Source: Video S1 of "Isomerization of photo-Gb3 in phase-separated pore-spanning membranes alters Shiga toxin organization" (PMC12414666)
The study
The authors use an azobenzene derivative of Gb3, the Shiga toxin receptor, to change lipid geometry with light in artificial phase-separated membranes, and examine membrane organization and toxin B subunit binding. No cells are filmed.

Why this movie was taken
It is the control without photo-Gb3 and without protein (DOPC/sphingomyelin/cholesterol/ATTO655-DOPE). Membranes span 3 µm pores of a SiOx-coated micro-cup substrate with closed bottoms. Left: ATTO655-DOPE (red), marker of the liquid-disordered phase, on the supported membrane between pores; the freestanding, liquid-ordered membrane over pores excludes it and looks dark. Middle: calcein (blue), water-soluble dye trapped in the cups, reporting membrane coverage. Right: merge. Confocal; UV-A (365 nm), then blue light (435–460 nm), 15 s each; exact onset times not given. Printed clock 0.00 to 22.10 min, 443 frames, about 3 s apart. Scale bar 4 µm.

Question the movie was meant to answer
Does irradiation itself affect the lipid-dye pattern or the trapped calcein when photo-Gb3 is absent, and if so when and where?

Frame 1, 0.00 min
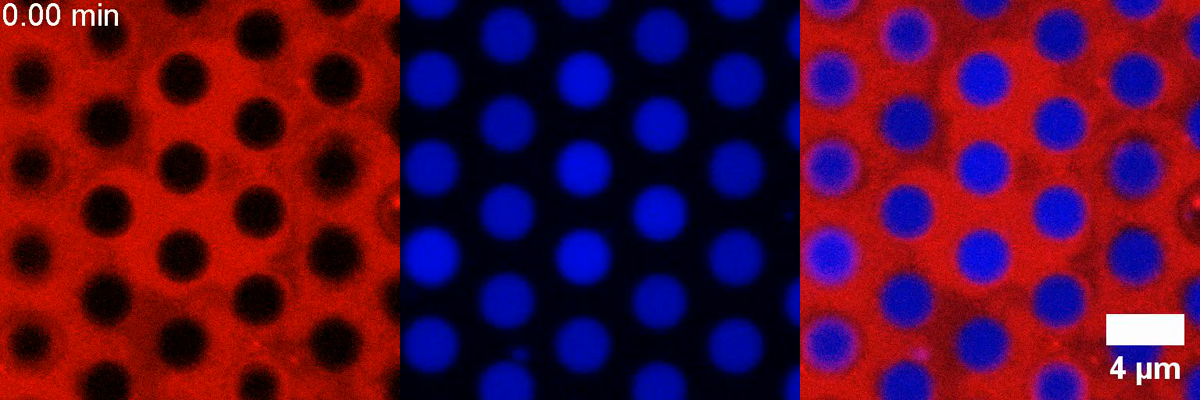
This is a cell-free model of a plasma membrane: a lipid sheet of DOPC, sphingomyelin and cholesterol that rests on a solid substrate and spans its closed, water-filled cups. Unsaturated DOPC favours a loose, liquid-disordered phase, which takes up ATTO655-DOPE. Sphingomyelin and cholesterol pack into a liquid-ordered phase, which excludes it. An intact span also keeps calcein in its cup, so calcein loss would report a leak or rupture. Photo-Gb3 should be absent, so UV-A and then blue light have no azobenzene to switch; any change would point to the light itself, for instance through bleaching or dye-sensitized lipid oxidation.

At the start the phases are sorted by support: ATTO655-DOPE fills the supported membrane, while the freestanding spans exclude it. A bare pore would also look dark, but every cup except one holds calcein with almost none between cups, so those spans are probably present and sealed. The exception, cut by one edge of the field, is nearly empty although its neighbours are full, and its opening carries partial ATTO655-DOPE signal and a bright lipid spot; its membrane may have leaked or sunk in. The brightest cups include a group under the most evenly labelled central area of the sheet; unequal loading or earlier leakage could explain the differences. At some pores, ATTO655-DOPE extends inward over the calcein, perhaps as disordered lipid past the rim, though focus could contribute. Fainter patches in the supported sheet may be ordered domains or thinner coverage.

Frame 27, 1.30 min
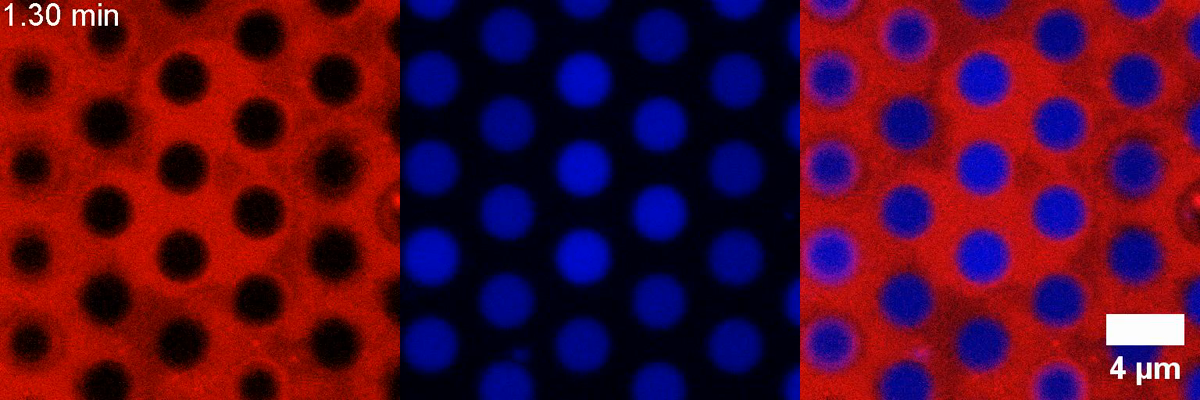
The cups are slowly losing calcein fluorescence while the lipid phases above them hold their arrangement. The dye dims in every filled cup, by about a fifth in most of them but only by about a tenth in the bright central group, with no sudden emptying and no visible build-up between cups, so no span appears to have ruptured. Cups cut by the edge of the field also lose only about a tenth. That is a telling pattern: dye mixes quickly within a cup, so a cup that the laser scans only in part should bleach more slowly, whereas leakage would not depend on where the field ends. Photobleaching by repeated scanning is therefore the likeliest main cause, with slow leakage possible on top. The slower loss in the fully scanned central group is not explained by this; more concentrated, partly self-quenched dye is one possibility. One bright cup, under a pore where disordered lipid seems to reach past the rim, loses as much as the dimmer cups.

ATTO655-DOPE still fills the supported sheet and stays out of the pore centres, so the ordered spans have neither taken up disordered lipid nor visibly shrunk. With no step in either signal, nothing here marks a UV-A or blue-light response.

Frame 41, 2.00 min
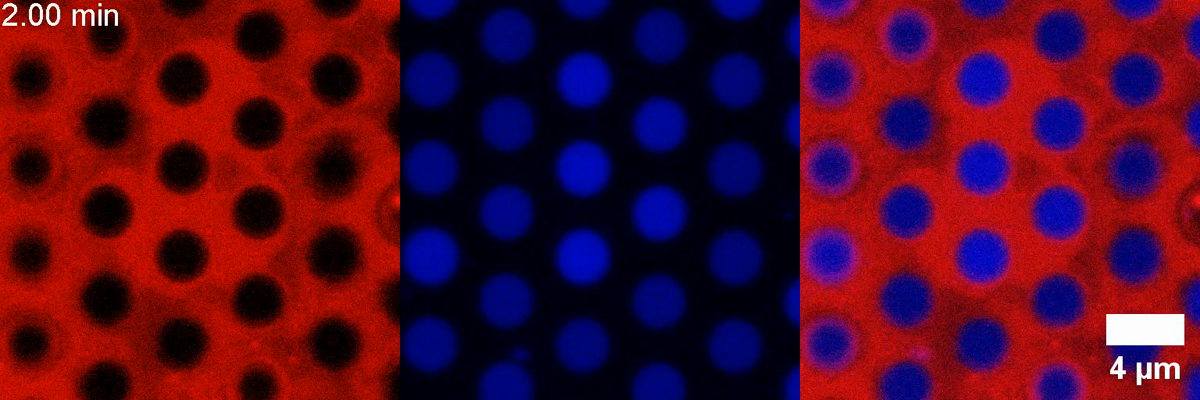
The system is continuing its slow drift, with no new event. Calcein dims slightly further across the cups, while the bright cups stay brighter than their neighbours and none empties abruptly. That shared, gradual loss still fits photobleaching of small, sealed dye pools better than spans breaking one at a time, although a slow leak in individual cups cannot be excluded.

The ordered spans keep excluding ATTO655-DOPE, and the supported sheet stays filled with disordered lipid, so the two phases remain sorted by support. Where disordered lipid seems to extend past a pore rim, it persists without clearly advancing over the span. At one such pore the fringe looks slightly dimmer and more diffuse, perhaps from minor lipid rearrangement or a focus change, but this is too small to call remodelling. Neither signal shows a step that would mark a response to light, and the frames do not reveal whether irradiation has begun.

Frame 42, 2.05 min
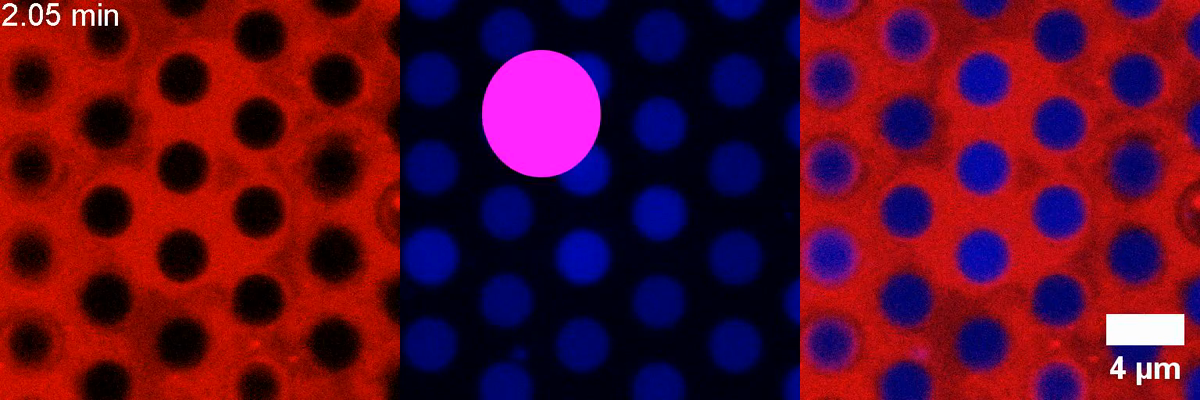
The trapped calcein loses fluorescence abruptly, probably through the UV-A pulse. A disc added over the calcein panel most likely marks irradiation; it is not dye or a membrane feature. Between one clock step and the next, cups across the field lose about 12 to 18% together, far more than the roughly 1% per frame before, while their brightness ranking stays much the same. The merge shows that cups hidden by the disc still hold calcein. Cups cut by the edge of the field lose at least as large a share as whole ones, unlike in the slow fade, as expected if the pulse lights entire cups rather than only the scanned field.

Such a synchronous, partial loss fits UV-A acting on the dye, through bleaching or a reversible dark state, better than many spans leaking equally at once.

The lipid signal steps too. ATTO655-DOPE brightens by about 5% over the supported sheet, the rims of central pores sharpen, and the pores along one side turn hazier, with dark centres widening from about 2.0 to 2.2 µm. Opposite changes on the two sides of the field fit a focus jump across a tilted sheet, perhaps during a pause for the pulse, better than domains growing. The ordered spans still exclude the marker, so the phases show no clear remodelling, as expected without photo-Gb3.

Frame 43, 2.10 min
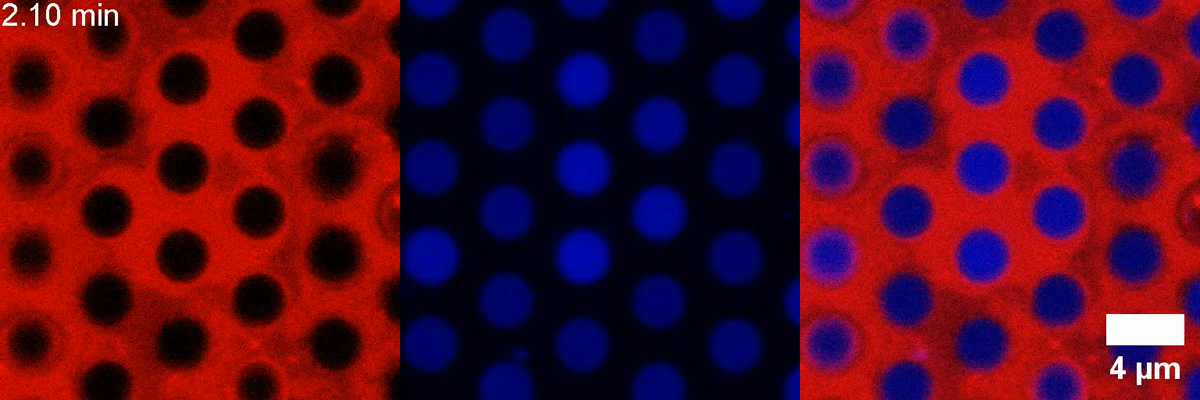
The cups keep their calcein at the lowered level, with neither recovery nor a second drop about 3 s later. The cups the disc had covered are full, with sharp outlines and their usual brightness relative to their neighbours, so the spans above them probably stayed sealed. That the loss persists slightly favours bleaching over a detection change or dark state that reverses within seconds, but only if the light is already off.

That timing is uncertain. The disc lasts one frame, while the pulse lasted 15 s, so the pulse was probably given during a pause that the clock does not count, making this the state after irradiation. The steps in brightness and focus at the disc frame fit such an interruption.

ATTO655-DOPE also keeps its slightly raised level over the supported sheet, and the pores along one side stay hazier. Neither has moved further, and the marker stays out of the ordered spans. So far, the pulse has changed how much dye fluoresces and where the focus lies, without clearly changing the phase pattern.

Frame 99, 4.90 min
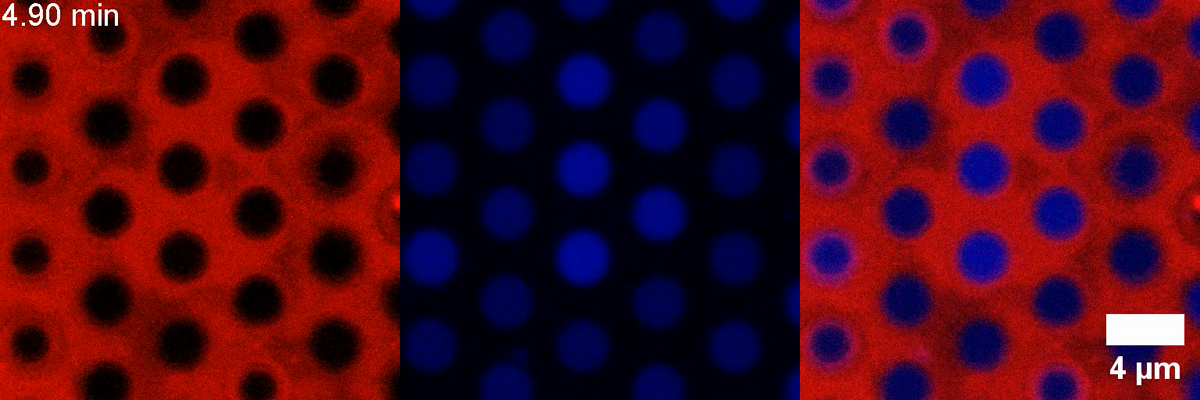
The membrane settles back over about two and a half minutes from the state that followed the first pulse. At the pores along one side, the dark centres that had turned hazy gradually become smaller, crisper discs, from about 2.2 to 1.9 µm across, each ringed by ATTO655-DOPE above a full-width calcein pool. The rims of central pores soften meanwhile, so a focal shift across a tilted sheet, perhaps a slow relaxation after the interruption for the pulse, explains this best; line tension rounding the ordered domains would not soften rims elsewhere. ATTO655-DOPE dims by roughly a tenth over the centre, losing the gain it showed at the pulse, partly through focus and partly through bleaching.

Calcein keeps fading slowly and does not recover from its earlier drop, which favours irreversible bleaching over a short-lived dark state. No cup empties suddenly. Most cups fade about twice as fast as the bright central group. One cup that began as bright as that group also fades faster, and cups cut by the edge of the field fade slowly although they are not bright, so display contrast alone cannot explain the difference.

A bright lipid spot strengthens at the nearly empty, ringed pore on the opposite edge, perhaps a local aggregate or a change in focus.

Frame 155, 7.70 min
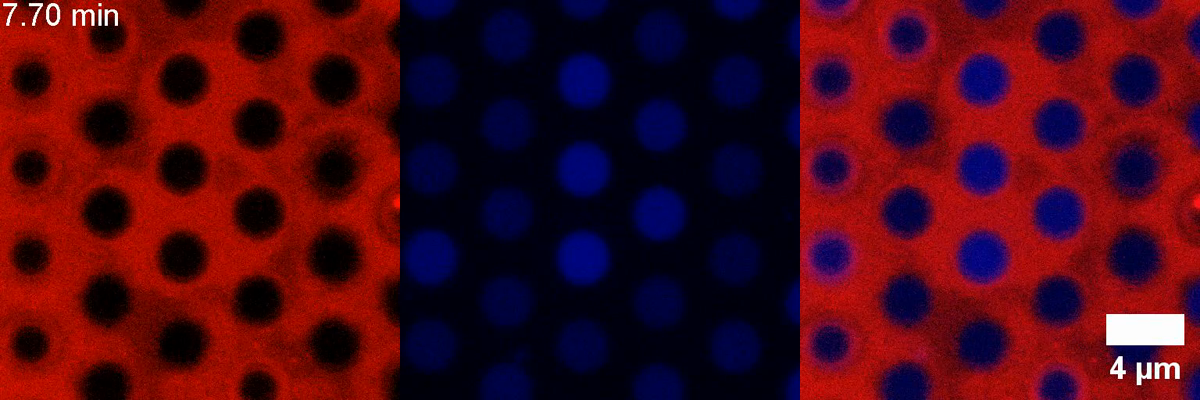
The lipid phases keep their arrangement while the cups go on losing calcein slowly. ATTO655-DOPE still fills the supported sheet and stays out of the ordered spans. At the ringed pores along one side, the dark centres turn hazy and then crisp again within about two minutes, while the central pore rims do roughly the opposite, and the sheet brightens and dims by a few per cent in step with them. Such a reversible, opposed change fits focus drifting across a tilted sheet, so line tension rounding those domains looks unlikely. The bright lipid spot also waxes and wanes, so its growth was probably not real either.

Calcein fades without a step or recovery, further supporting irreversible bleaching for the earlier drop. No cup empties suddenly. Most cups lose about 30% during this interval, and the brightest central ones only about 20%. The rates differ by cup rather than by brightness: cups cut by the edge of the field, which the laser scans only in part, also fade slowly. Scan bleaching therefore accounts for much of the loss, while unequal slow leakage remains possible. Nothing here marks a blue-light response.

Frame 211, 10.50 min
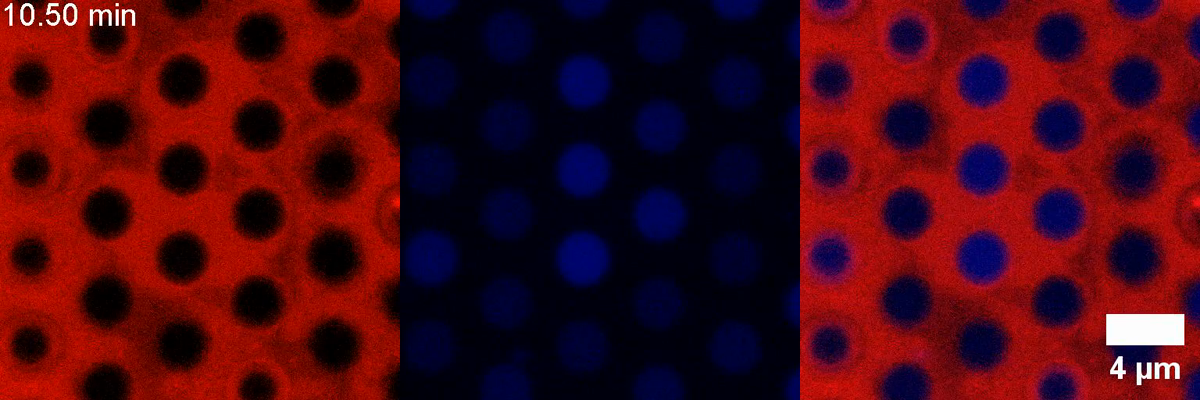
The system holds steady apart from its slow loss of calcein fluorescence. Every filled cup fades further with no step, recovery or sudden emptying, by about a quarter in most cups and a sixth in the brightest central ones. Most cups now hold about 20 to 30% of their starting signal and the central group about 30 to 45%. The spans above them have probably stayed sealed, since gradual bleaching by the scan still explains most of the loss: cups cut by the edge of the field, scanned only in part, keep around 40% although they began no brighter than most. Slow leakage in the faster-fading cups is not excluded.

ATTO655-DOPE still fills the supported sheet and stays out of the ordered spans; the rims show only small fluctuations in sharpness, as expected from focus. The fainter patches in the supported sheet stay in nearly the same places over almost three minutes. Friction with the substrate probably pins them, whether they are ordered domains or areas of different coverage, whereas free domains would be expected to drift and merge.

Neither signal marks a blue-light response, though the frames do not show whether that pulse has been given.

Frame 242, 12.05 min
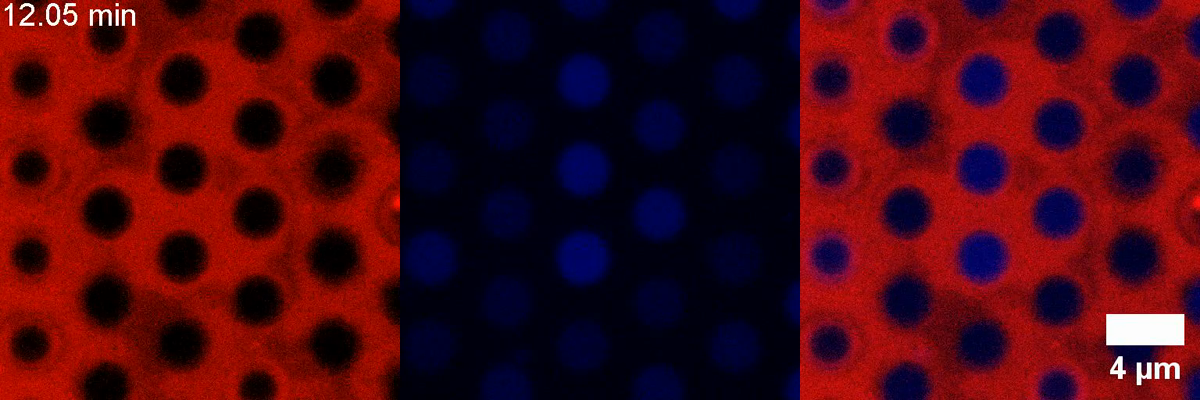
The membrane shows no new event: its ordered spans and disordered supported sheet keep their places, while calcein fades a little further without a step, recovery or sudden emptying. Since the previous view the brightest cups have lost only about a tenth, although they are now down to roughly 30 to 45% of their starting signal; their spans probably remain sealed.

The stability of the lipid pattern is informative because membranes over such pores are fluid: a labelled transmembrane peptide diffuses at about 3 µm²/s there, and lipids and peptides move two to four times more slowly on the supported part (PMC8071798), so a few micrometres take seconds to tens of seconds. ATTO655-DOPE therefore has ample time to enter the spans, yet the signal in the central pores is only about 3% of that in the sheet. This suggests that the phases are held near a steady partition between free and supported membrane rather than merely being slow to mix. At the ringed pores, the smaller dark centres persist, with only back-and-forth changes in rim sharpness that fit focus better than domain growth or shrinkage.

About ten minutes after the calcein drop, there is still no sign of a delayed lipid response to that presumed irradiation, and nothing here marks a blue-light effect.

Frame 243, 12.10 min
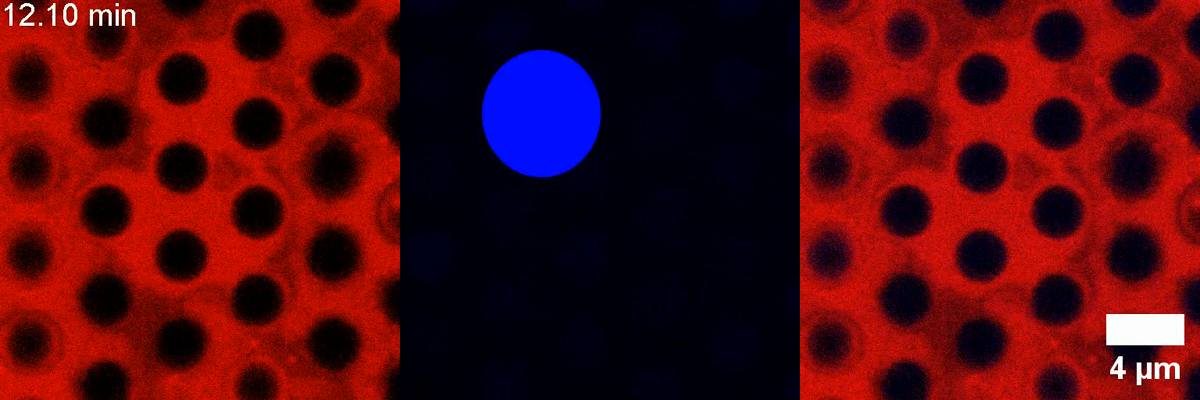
Calcein in nearly every cup loses most of its remaining fluorescence within one clock step, about 75 to 90%, most likely because the blue-light pulse has bleached it. A disc again covers part of the calcein panel, and this one probably marks the blue pulse, whose 15 s may fall in a pause the clock does not count. The merge shows that the cups beneath the disc have dimmed too. Calcein absorbs 435–460 nm light much better than 365 nm, so a far larger loss than at the first pulse fits direct photobleaching. Simultaneous rupture of all spans is less likely but not excluded.

The lipid marker jumps the other way. ATTO655-DOPE brightens by about 14% over the supported sheet, most strongly in its centre, returning to about its starting level. Central rims sharpen while the pores along one side turn hazier, their dark centres widening from about 1.9 to 2.2 µm. A focus shift across a tilted sheet explains the rims, but the gain exceeds what this sharpness gave in earlier minutes. Fresh lipid may have diffused in from outside the scanned field while scanning paused, or light may have revived dark dye. ATTO655-DOPE still stays out of the central pores, so the phases have not clearly rearranged.

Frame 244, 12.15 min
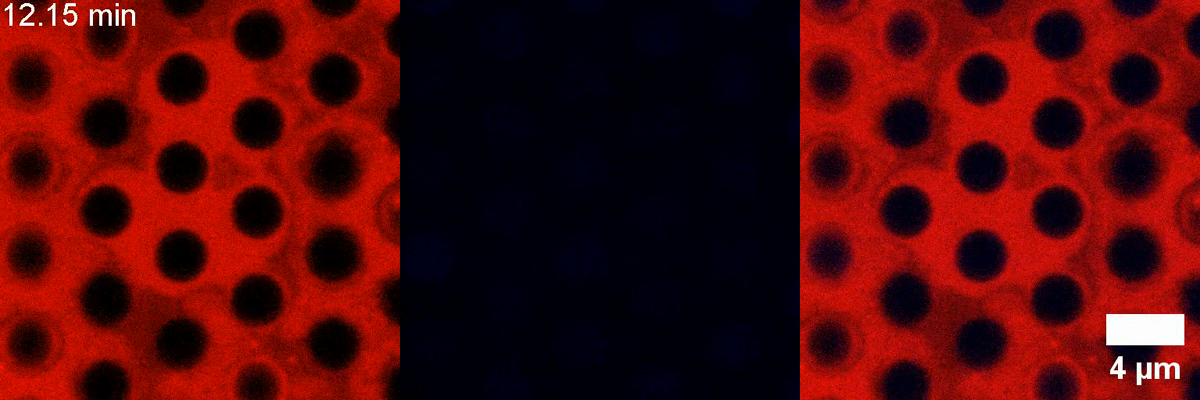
The cups hold their calcein signal at the new low level, neither regaining fluorescence nor visibly losing more in the roughly 3 s since the drop. That fits permanent bleaching better than a dark state that reverses within seconds, although the slower recovery seen in some dyes is not excluded.

The faint remainder still sits in the cups, including those the disc had covered, and the slightly brighter cups are the same ones as a frame ago. In water, a dye this small would escape an open micrometre-sized cup in well under a few seconds, so this persistence weakens the idea that all spans ruptured together. It is not proof, since so weak a signal could include dye adsorbed to the walls or background.

ATTO655-DOPE still fills the supported sheet and stays out of the pore centres, with the hazier pores along one side unchanged. The lipid phases therefore show no immediate rearrangement after the presumed blue pulse.

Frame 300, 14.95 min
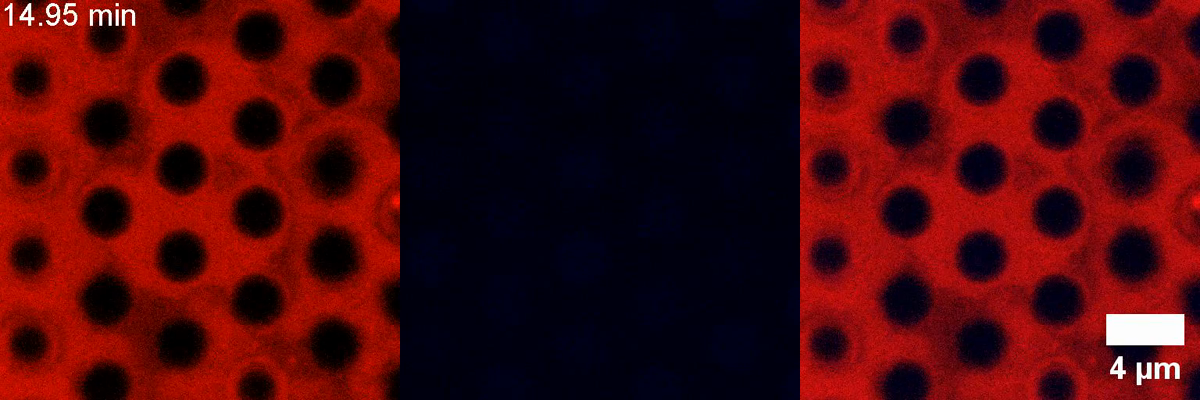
The lipid phases keep their arrangement for almost three minutes after the presumed blue pulse, and the cups do not regain calcein fluorescence. The residual signal stays faint and nearly flat, so any dark state reversing within minutes is now unlikely and permanent bleaching is the better reading. With so little dye left, calcein can no longer say whether a span stays sealed.

ATTO655-DOPE dims by about a tenth across the centre of the supported sheet, giving back much of the gain it showed at the pulse, but does not enter the central pores. Part of this is focus and part is renewed bleaching by the scan, since the sheet also becomes dimmer at equal sharpness. Lipid mixing into the ordered spans would instead brighten them.

At pores along one side, the hazy dark centres become smaller, crisper, ringed discs within two to three minutes, while central rims soften slightly. The same course followed the first pulse: a step to haze, then a slow return. The light, or the pause made to give it, therefore probably disturbs focus, which then relaxes. The opposed changes, and similar reversals between pulses, still favour focus over domain remodelling.

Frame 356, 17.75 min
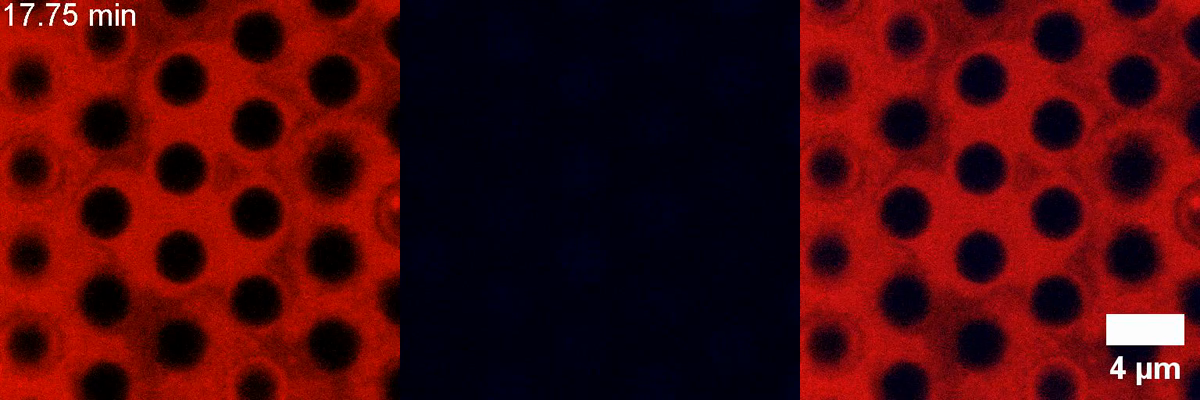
The membrane shows no new event more than five minutes after the presumed blue pulse: ATTO655-DOPE stays in the supported sheet and out of the pore centres, and the fainter supported patches keep their places. In membrane vesicles derived from cells, lipid peroxidation can promote phase separation (PMC10797634). No such change is seen here, so any light-driven oxidation was probably too slight to disturb the phases visibly, although small chemical changes would be missed.

The crisp ringed centres along one side become slightly hazier again without a fresh light signal, which shows that focus drifts on its own and need not follow irradiation.

One pore near the opposite side has a broad, graded rim while close neighbours stay sharp, and it is slowly changing. The partial ATTO655-DOPE fringe inside its opening has thinned, so its dark zone has grown from about 2.5 to 2.7 µm since the start, against a few hundredths of a micrometre at most central pores. A sheet-wide tilt cannot easily explain so local a change. The ordered domain may be spreading to the rim, disordered lipid trapped there may be bleaching without being replaced, or the membrane may be changing height.

Residual calcein remains barely above background without recovery, so it still cannot report whether spans are sealed.

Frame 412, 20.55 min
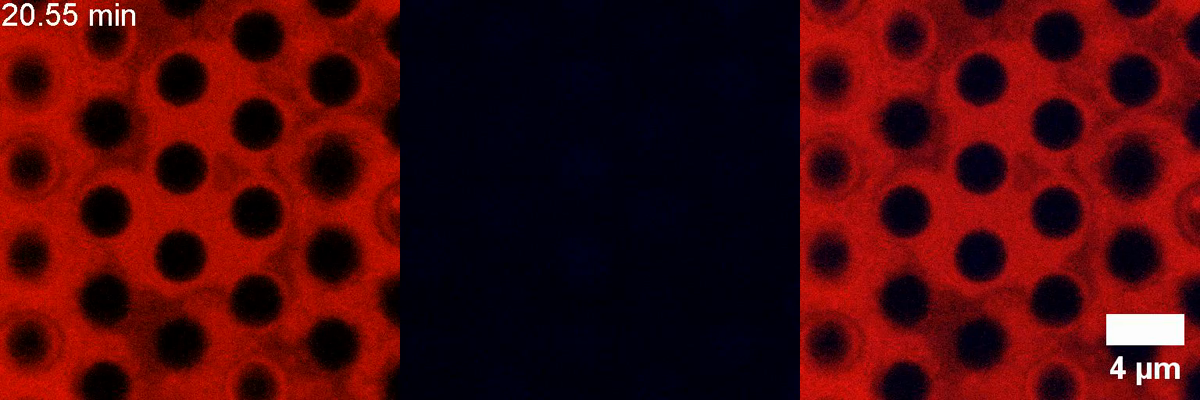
The membrane shows no new event more than eight minutes after the presumed blue pulse. ATTO655-DOPE fills the supported sheet and stays out of the central pores, and the fainter supported patches keep their places. Its slight further dimming fits bleaching by the scan, since mixing into the ordered spans would brighten their centres.

The pores along one side carry faint concentric rings that lie outside the expected 3 µm opening and change in contrast back and forth. Membrane over solid support has no obvious reason to form such rings around each pore, so defocus probably creates them. It may also shrink the apparent dark centres there, which move between about 1.8 and 2.2 µm with focus, and this weakens the case that disordered lipid reaches past those rims.

At the pore with the graded rim, the dark zone now measures about 2.8 µm, against about 2.6 µm at similar sharpness after the first pulse, so its inner fringe of ATTO655-DOPE has continued to thin.

Calcein stays barely above background without recovery, so its loss is effectively permanent, but sealing can no longer be judged. The steps that coincided with the pulses remain changes in dye brightness and focus, not in the phase pattern.

